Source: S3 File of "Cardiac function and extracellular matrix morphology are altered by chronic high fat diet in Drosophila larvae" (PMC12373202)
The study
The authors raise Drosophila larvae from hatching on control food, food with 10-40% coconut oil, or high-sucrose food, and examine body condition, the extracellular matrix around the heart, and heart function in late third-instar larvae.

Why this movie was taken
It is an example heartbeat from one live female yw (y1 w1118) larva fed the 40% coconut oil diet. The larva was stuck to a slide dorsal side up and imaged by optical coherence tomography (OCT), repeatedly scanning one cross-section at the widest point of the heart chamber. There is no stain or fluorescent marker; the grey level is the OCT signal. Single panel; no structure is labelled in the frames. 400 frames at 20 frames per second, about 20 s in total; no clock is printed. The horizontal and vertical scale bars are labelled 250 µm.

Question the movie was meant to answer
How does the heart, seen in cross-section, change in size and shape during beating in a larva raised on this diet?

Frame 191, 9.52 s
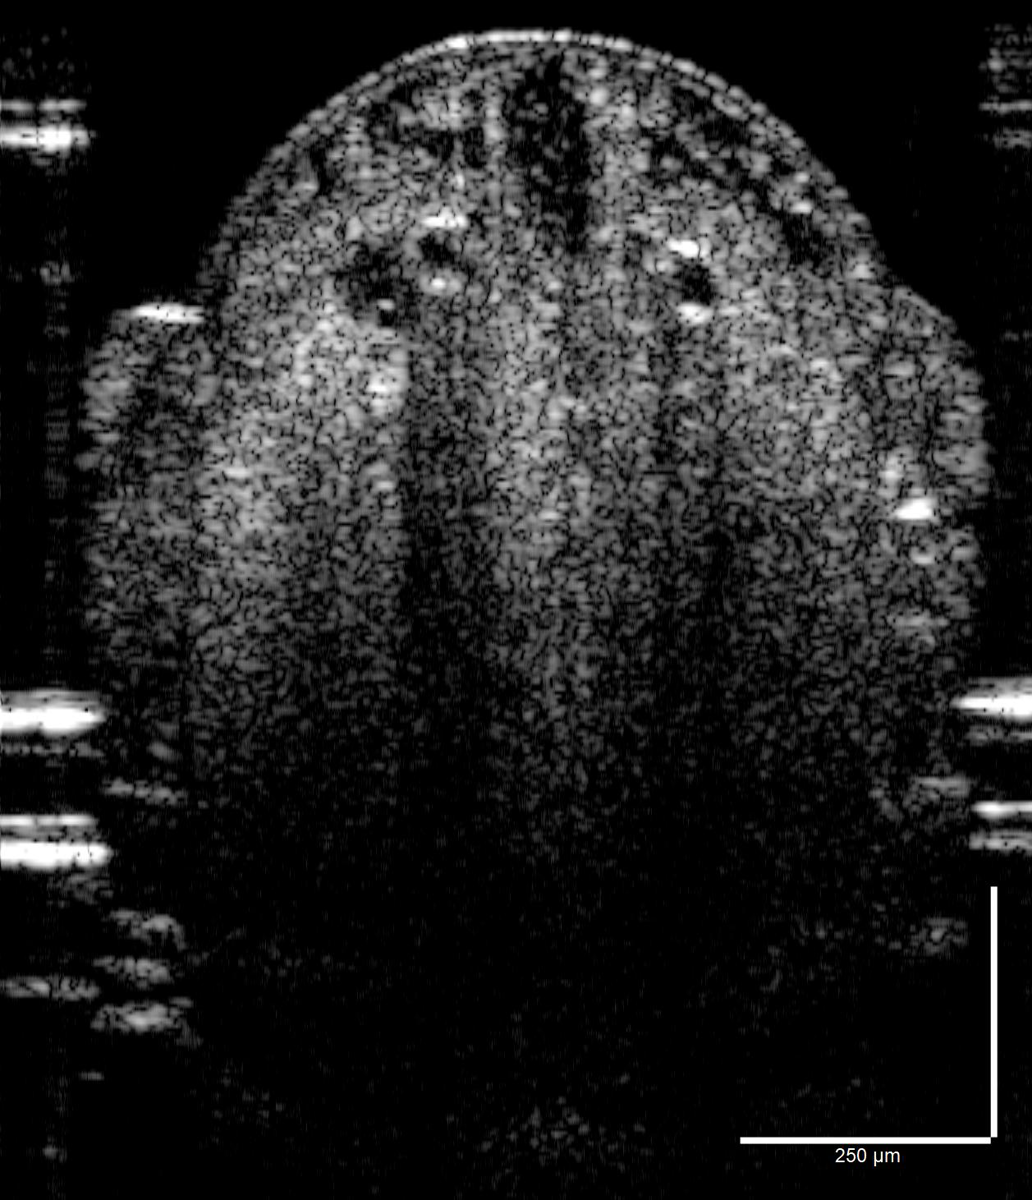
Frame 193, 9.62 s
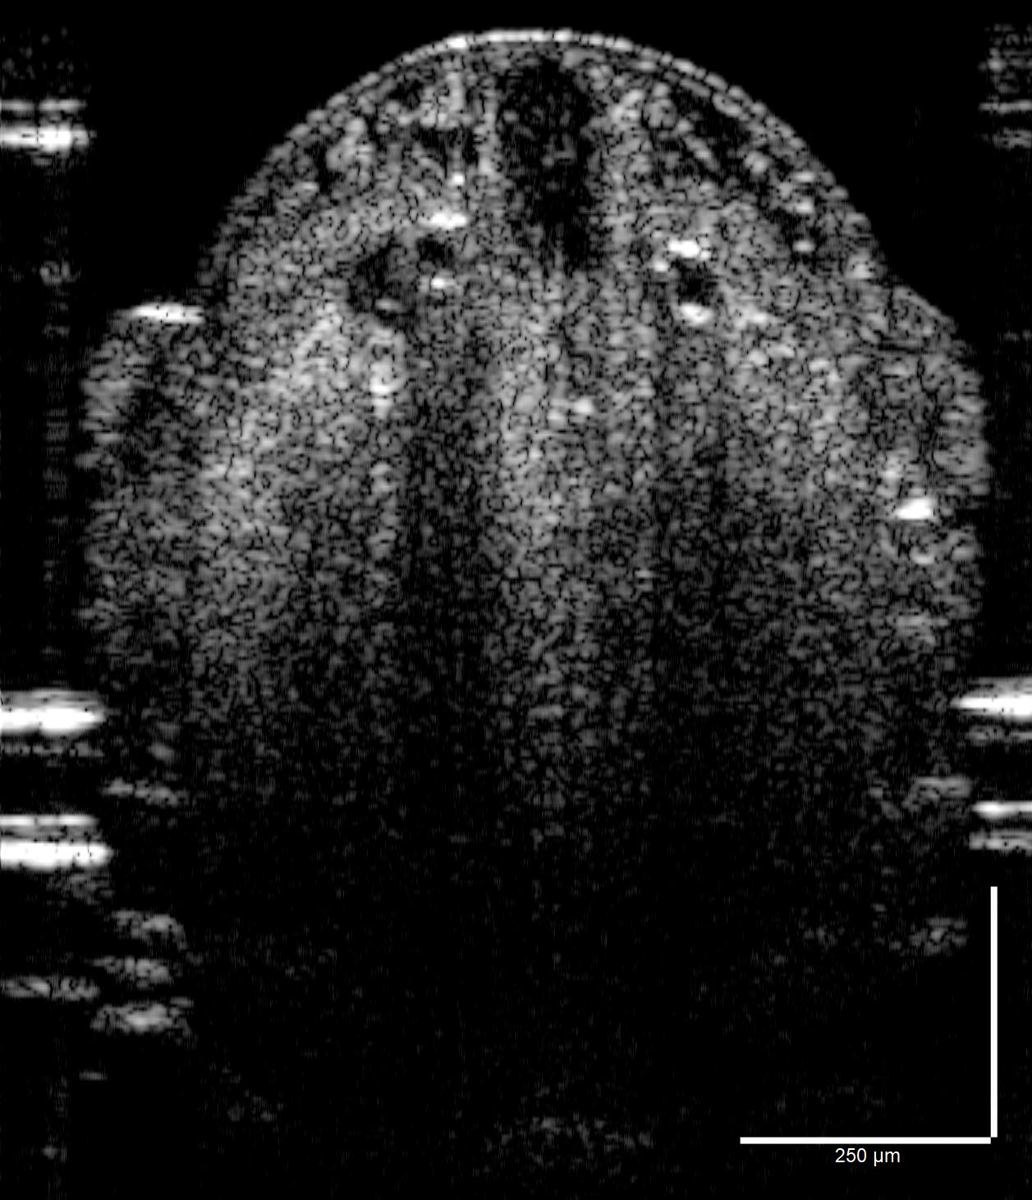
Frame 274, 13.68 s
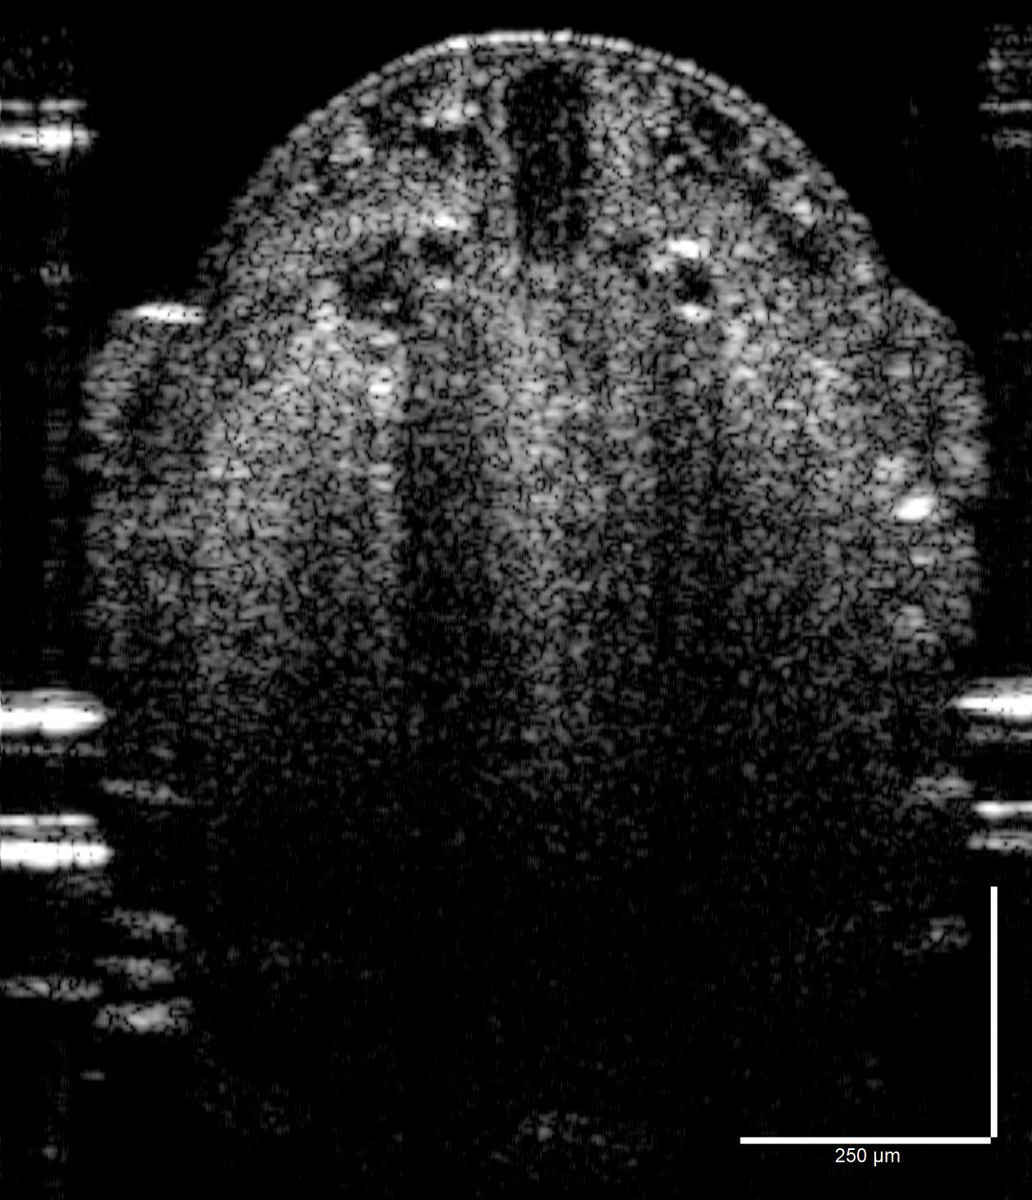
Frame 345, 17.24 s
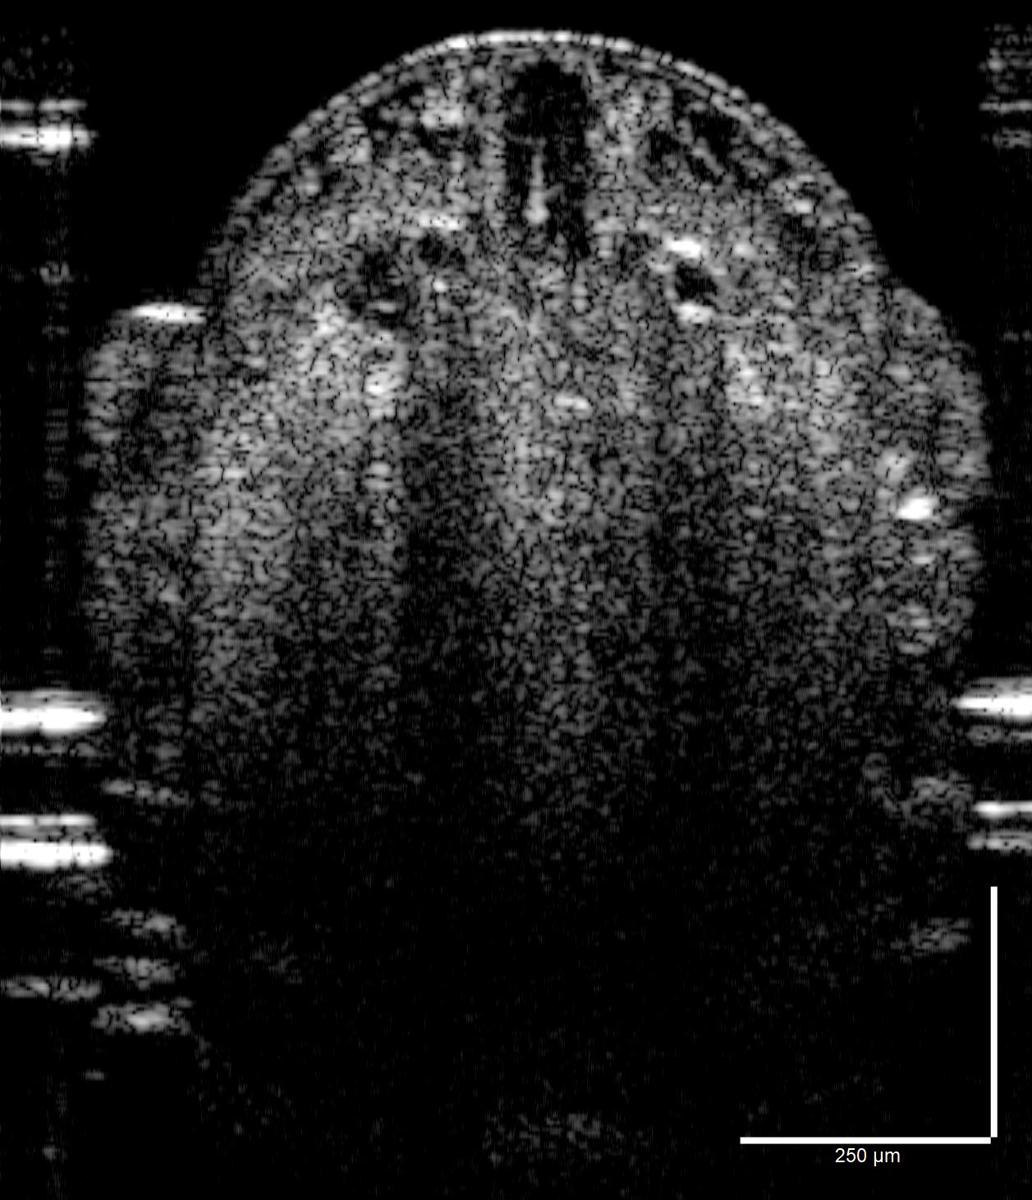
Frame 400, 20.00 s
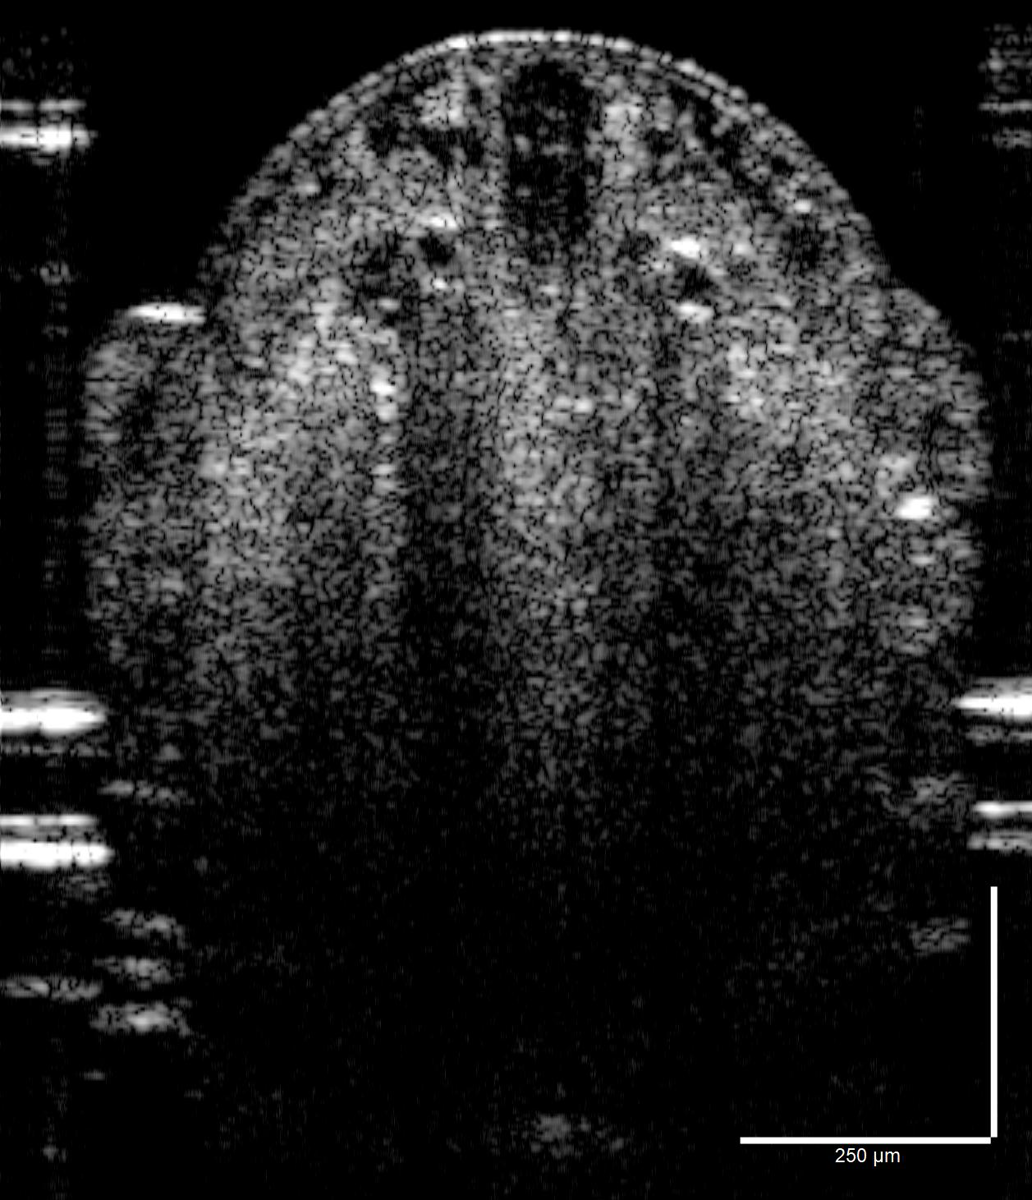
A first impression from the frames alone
A tethered-looking scatterer appears in the lumen in bursts and stays put through systole and diastole. Seen: a bright spot or streak appears near 15.69 s, persists at about 15.99-16.29 s and 16.54-16.89 s, forms a ~75 µm streak at 17.24 s, returns at 17.50 s and about 17.75-18.35 s (clear at 18.25 s), then fades. It keeps nearly one position while the side walls move. Known: circulating hemocytes should be carried by flow, whereas ostial cells protrude into the larval heart lumen as inflow valves. Inference: an ostial lip, a wall fold or cells stuck to the wall is sliding in and out of the section. Adherent hemocytes or aggregates in a lipid-fed larva would be the most novel reading, and the movie does not single it out.

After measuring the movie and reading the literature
A shadow-casting strand flickers inside a beating heart
Inside the heart of one live fly larva raised on 40% coconut oil, a bright strand appeared seven times in about three seconds at nearly the same side-to-side position and cast an optical shadow, so it is probably a real object, but what it is and whether it is attached are untested.

Blood pumped through the larval heart should carry a free cell out of one OCT section quickly. The control movie fits that: bright dots inside the lumen change place from frame to frame. In the single 40% oil larva something different happens late in the movie. A bright vertical strand appears seven times between frames 314 and 376, left of centre in the deeper lumen, for 1, 7, 9, 1, 1, 13 and 3 frames, at up to four times the lumen background. A lumen-wide search puts 29 of 32 detections in this episode at one lateral site.

What cannot be tested comes first: attachment, identity and a diet effect need adjacent planes, markers and more animals.

The first reader was right that it returns to one place, with a qualification. Sideways the run centroids span 7.5 px, about one resolution cell, while the walls move 18-21 px. In depth it is not fixed: the lower tip ranges over almost 50 µm and follows neither the heart floor nor lumen area. It occurs in contracted and relaxed hearts without significant beat locking.

The new evidence is a shadow. Tissue in the same column, well below the heart, is darker on average when the strand is strong (23 frames on, 27 off; r=-0.82, most extreme of 64 shifted controls -0.31), in both heart states. That favours matter in the light path over a ghost. Against it, there is no darkening in the first 50 px or so beneath the strand. Two regions beside the heart keep their speckle between on and off frames; the test detects a 20% pattern change but not reliably 10%, and a few isolated blocks do change. Whole-body slipping is therefore unlikely, but the heart alone could slide lengthwise.

A free cell should not return six times to one lateral site. A restrained object is the best reading (about 60%), but restraint is inferred; no stalk is seen. An ostial lip is the ordinary candidate (35%): OCT has shown paired ostia in the larval lumen, moving each beat. Lack of beat locking, lack of a partner and late onset count against it. A retained clump, clot or debris (25%) explains those but has no marker.

The strand is absent from 2 of 2 other movies, one control and one 20% oil. No link to fat feeding can be claimed. The paper, in the passages and OCT figure inspected, does not mention it. Searches found hemocytes gathering at insect heart valves, mainly after infection, but no such luminal strand; one relevant OCT paper was unavailable.

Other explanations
1. Ostial lip or wall fold (~35%). For: OCT has shown three pairs of lateral ostia protruding into the larval lumen; an off-centre vertical strand fits. Against: ostia move with every beat, this shows no beat locking; absent or faint for 15 s; no partner opposite; 25-30 µm from the left wall.
2. Restrained hemocyte clump, clot or debris (~25%). For: shadow, late onset, return, changing depth, larger than the dots in the control. Against: no marker, no attachment.
3. Free cells or aggregates, one or successive (~12%). For: control lumen has bright dots that change between frames; tip depth varies freely here. Against: those are scattered and brief; here 7 appearances share one lateral site.
4. Whole-body section drift (~5%). For: slow drift exists (epoch correlation 0.61-0.64 v 0.70 within an epoch) and may have brought the structure near the plane; a few isolated blocks change. Against: side regions do not change between on and off frames.
5. Intracardiac valve cell (~5%). Sits at the aorta/ventricle boundary, section is at the widest point, and it changes shape every beat.
6. Optical or display artefact (~3%). For: no shadow in the first ~50 px beneath. Against: shadow deeper, depth change, clean opposite strip, normalised brightness, no duplicate frames.
Remainder ~15%: bubble, foreign body, organism, other.

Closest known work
Nearest opened: PMC3003684, en-face OCT of wild-type and Tropomyosin-mutant larval hearts, paired ostia protruding into the lumen and moving through each beat. Same: label-free OCT, larval heart, wall structures in the lumen. Left as new: one-sided, intermittent, not beat-locked, shadow-casting, in 1 larva.
PMC11925464 (passages opened): two-cell intracardiac valve; flow tracked with particles, cites GFP-hemocyte tracking. Differs: deforms each cycle, at the aorta boundary.
PMC13156796 (passages opened): valve and ostial cells; no luminal mass in them.
PMC10130661 (passages opened): review stating that high-fat diet gives dysfunctional ostia (Birse 2010); no luminal object in them.
Not opened, titles/openings only: PMC6121077, PMC7688319 and PMC12594744, PMC13542457: hemocytes gather on the heart or its valves, mostly in mosquitoes and after infection. Differs: not a strand in the lumen.
PMC2994925 (Doppler OCT flow in Drosophila): tried, not in the open collection, so a relevant paper remains unread.

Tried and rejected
Tip follows heart floor: suggestive in 320-326, but r=-0.05 overall and no lag helps. Beat locking: none found. First wall segmentation failed, its right wall latched onto the strand at x=540; redone in a check. The 'below heart' block first suggested a slice change (above all shifts); the block map puts the strongest change below the heart in the strand's column, i.e. the shadow. A patch at the floor near x 515, y 238 is brighter in on frames (ratio 1.12, null SD 0.04): could be an attachment or floor motion, not pursued as evidence since many strips were tested and frames there were not phase-matched. Slice test calibrated by mixing in another epoch's speckle. Axial beading: spacing variable, no stable period. The three-movie detector is coarse because scale and noise differ (control 377 px wide); it did pick single-frame dots in the control.

